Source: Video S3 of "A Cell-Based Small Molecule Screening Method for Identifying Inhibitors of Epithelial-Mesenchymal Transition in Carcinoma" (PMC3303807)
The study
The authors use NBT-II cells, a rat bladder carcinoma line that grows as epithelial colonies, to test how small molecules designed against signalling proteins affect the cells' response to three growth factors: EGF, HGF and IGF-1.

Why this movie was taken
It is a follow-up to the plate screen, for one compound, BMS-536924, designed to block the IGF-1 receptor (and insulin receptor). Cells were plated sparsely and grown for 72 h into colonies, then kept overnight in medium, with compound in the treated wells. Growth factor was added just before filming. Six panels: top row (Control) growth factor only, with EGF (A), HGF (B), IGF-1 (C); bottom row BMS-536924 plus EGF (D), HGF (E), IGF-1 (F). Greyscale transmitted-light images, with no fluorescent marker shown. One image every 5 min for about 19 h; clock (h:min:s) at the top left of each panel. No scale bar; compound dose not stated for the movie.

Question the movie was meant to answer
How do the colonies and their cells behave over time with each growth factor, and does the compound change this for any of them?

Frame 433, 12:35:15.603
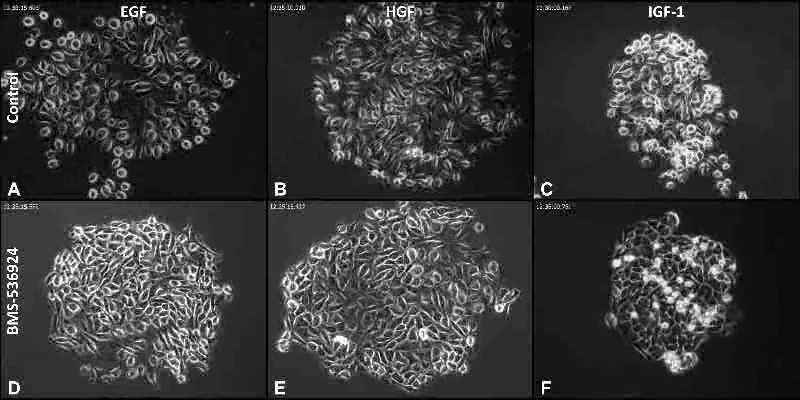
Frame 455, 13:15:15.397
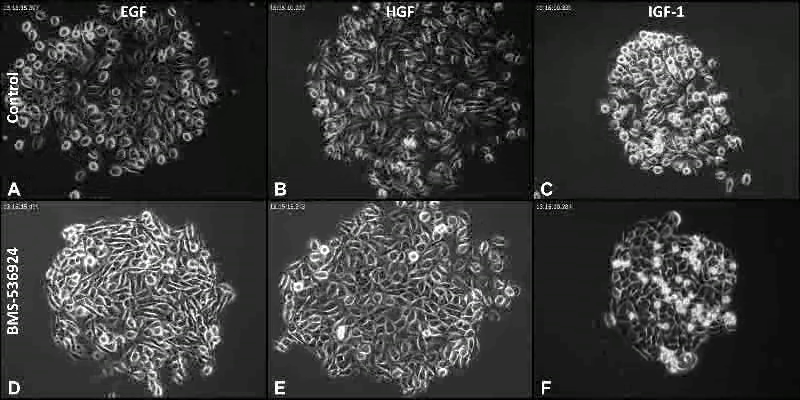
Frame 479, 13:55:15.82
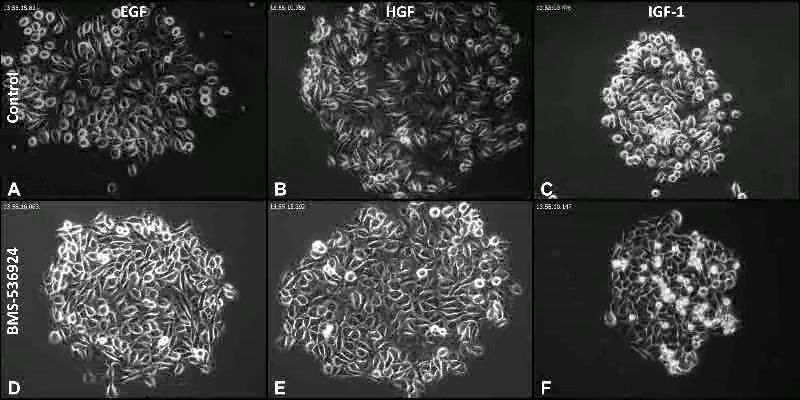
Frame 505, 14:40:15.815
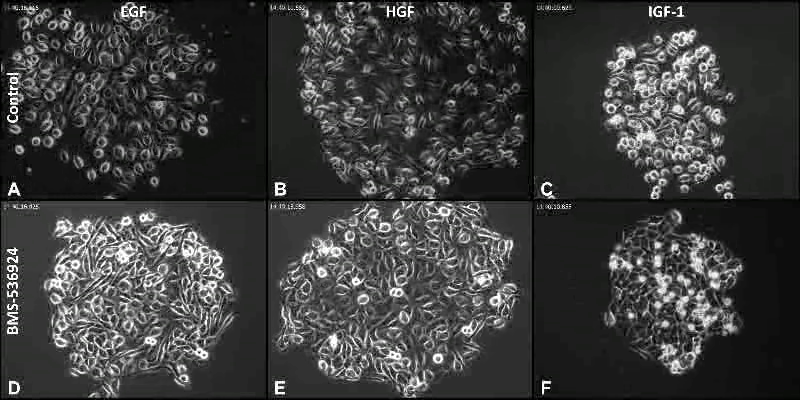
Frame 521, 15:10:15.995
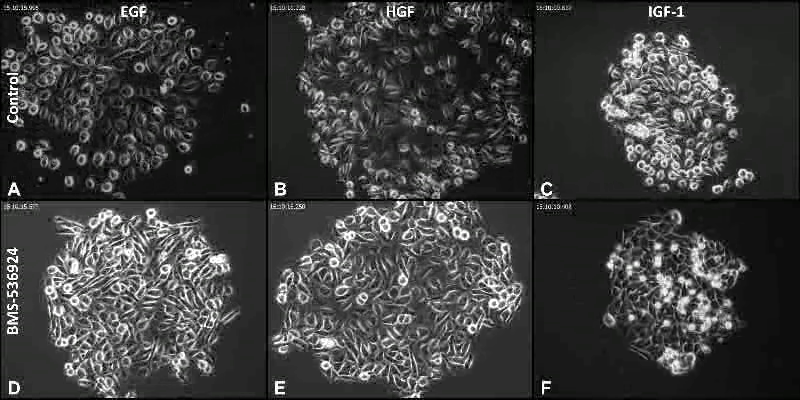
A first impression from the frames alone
A second wave of cell rounding about 13-18 h after growth factor, after hours with few rounded cells. In E, bright rounded cells, many in pairs, are common in the first 2.5-3 h and scarce at about 8-12.5 h (a handful plus one persistent clump). They then return as clean, separate rings across the flattened centre, roughly twenty by eye at 15:35. D also looks poorer in bright rounded cells mid-film and richer from about 13 h. The notes call these cells possible mitoses one at a time and do not treat them as two separated waves. From established knowledge, cells held overnight in medium and then given growth factor can re-enter the cycle as a partly synchronous cohort. My inference is that motility and proliferation run on different clocks, and that the compound does not stop HGF- or EGF-driven cycling. The scattering controls show no equally obvious late wave, but their images are dimmer. Crowding, loosened adhesion or a focus shift could also raise the count.

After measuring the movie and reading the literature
Cell divisions dip, then return, in one colony
In one bladder-cancer cell colony given HGF and an IGF-1-receptor blocker, cells round up and divide in the first hours, divide about four times less often from roughly 4 to 12.5 hours, and then divide often again from about 13.5 hours; a similar dip is picked up in 6 of 20 colonies measured, mostly drug-treated ones, and its cause is untested.

What cannot be tested comes first: there is one colony per condition, no well without growth factor, no nuclear or cycle marker, and I did not measure cell speed. Cause and cycle phase are therefore open.

The observation holds for panel E (HGF + BMS-536924). Rounded cells per image go 12.5, 8.5, 9.2, then 24.6 at 13-18 h; with a threshold scaled to each frame they go 9.5, 5.6, 4.3, 11.7. The return is real, but its excess over the start is mostly brightness.

Are they dividing? Of tracks scored blind to time, 12/16 early, 5/16 mid and 10/16 late went from one ring to a doublet. Scaled by track numbers, that is about 7.7, 2.1 and 15 divisions per hour. Division-like onsets per area fall from 11.8 to 2.7 and return to 17.2, stepping up near 13.5 h. The dip is the more notable feature.

Panel D is weaker. Its dip is clear (1/8 tracks dividing at 8-14 h), but only 3/12 late tracks clearly divide, and the brightness-scaled count shows no late rise.

By one fixed rule, the pattern is present in 6 of 20 panels, in 3 of 5 other movies: S3 D and E, S1 E, S4 D, S6 E and weakly S4 A. Fourteen panels fail, including 5 of 6 colonies given EGF or HGF alone and A83-01 + HGF. Five of the six positives are compound-treated, so I do not claim that growth factor alone causes it. Detection was checked by eye only in S3 D and E, and scattering controls are poorly measured.

The interpretation is partly supported. Growth under EGF and HGF does continue with the compound: E and D divide, and Table S1 gives cell count ratios of 3.6/3.0 and 3.6/2.6, against 2.1/1.9 with IGF-1. Re-entry from rest fits poorly, because assay medium is elsewhere defined with 10% serum and cells were dividing from the start. A temporary hold in cycling cells, from compound, medium refresh, factor or chance family synchrony, is my inference.

The paper describes no division timing. Figures 4, 5, S2 and Tables 1, S2 were not opened. The nearest paper opened, PMC6506521, reports G1/S arrest in TGF-beta EMT; only the short dip and return would be new here. A fair test: several H2B-mCherry/FUCCI colonies with and without HGF and with and without compound.

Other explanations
(1) Brightness, focus or crowding creates the late wave. For: flat cells brighten in D and E; only 3/12 late D tracks clearly divide; the overshoot in E nearly vanishes with relative threshold. Against, for E: dip and return persist with relative threshold and 10/16 late tracks divide. Whole explanation for E 0.08; a large part of D's late rise 0.5.
(2) More cells late. For: colony area doubles (22k to 47k px). Against: per-area rate still goes 11.8, 2.7, 17.2. 0.1.
(3) Compound plus overnight medium refresh synchronises cells. For: 5 of the 6 panels with the pattern are compound-treated and 1 of 6 EGF/HGF-only controls has it; treated wells got compound overnight. Against: control wells brighter, dimmer or more scattered, so less well measured; A83-01+HGF (S4 E) and PF+EGF (S2 D) do not meet the rule. 0.5.
(4) Growth factor alone. For: all panels with the pattern carry active EGF or HGF. Against: 5 of 6 growth-factor-only controls fail the rule. 0.15.
(5) Chance or residual family synchrony in single colonies. For: one colony per condition, dip timing differs between panels, 14 of 20 fail the rule. Against: near-absence of events in D at 8-14 h (4 detected). 0.25.
(6) Rounding by lost adhesion or death. For: 6/16 late tracks in E were not clear divisions (3 of them ambiguous) and a clump persists. Against: 10/16 divide. 0.1 as main cause.

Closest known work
PMC3303807 (opened in parts): same cells, compound and movie; reports endpoint growth and dispersion, not division timing. Nearest other paper opened: PMC6506521 (keyword passages only): TGF-beta EMT in NMuMG cells arrests and synchronises cells at G1/S after 48 h. Same: EMT linked to a cell-cycle pause. Different: factor, cells, time scale, and no return of divisions in the passage read. PMC3535415 (abstract opening only): MAPK uncouples cycle progression from spreading in cycling cells. PMC2375255 (abstract opening only): growth-factor scattering of bladder carcinoma lines. Seven searches gave no division time course in NBT-II scattering; that is a limited search. What is left as new is only the time course: a few-hour dip and return of mitoses within 19 h in a scattering colony. Partial synchrony after medium or factor changes is established knowledge.

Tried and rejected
Fixed-brightness counts alone: rejected because D and E brighten. The relative threshold gives near-zero counts in bright panels (S3 C, most of S3 D, S6 A, S6 D), so it fails there and does not confirm D's late rise: in D it reads 6.6, 2.4, 0.3, 0.0, which goes against a late wave in D. The first all-panel division run printed nothing; rerun on 20 panels. The detector overcounts where cells scatter singly (S3 A, S5 B), weakening control comparison. S3 A is the same clip as S2 A (correlation 0.99-1.0); other repeats of controls between movies were judged by eye, and each was counted once. In my first version I said the compound is not required and that S2 and S5 lack the pattern; recounting with one rule withdrew the first claim and softened the second.

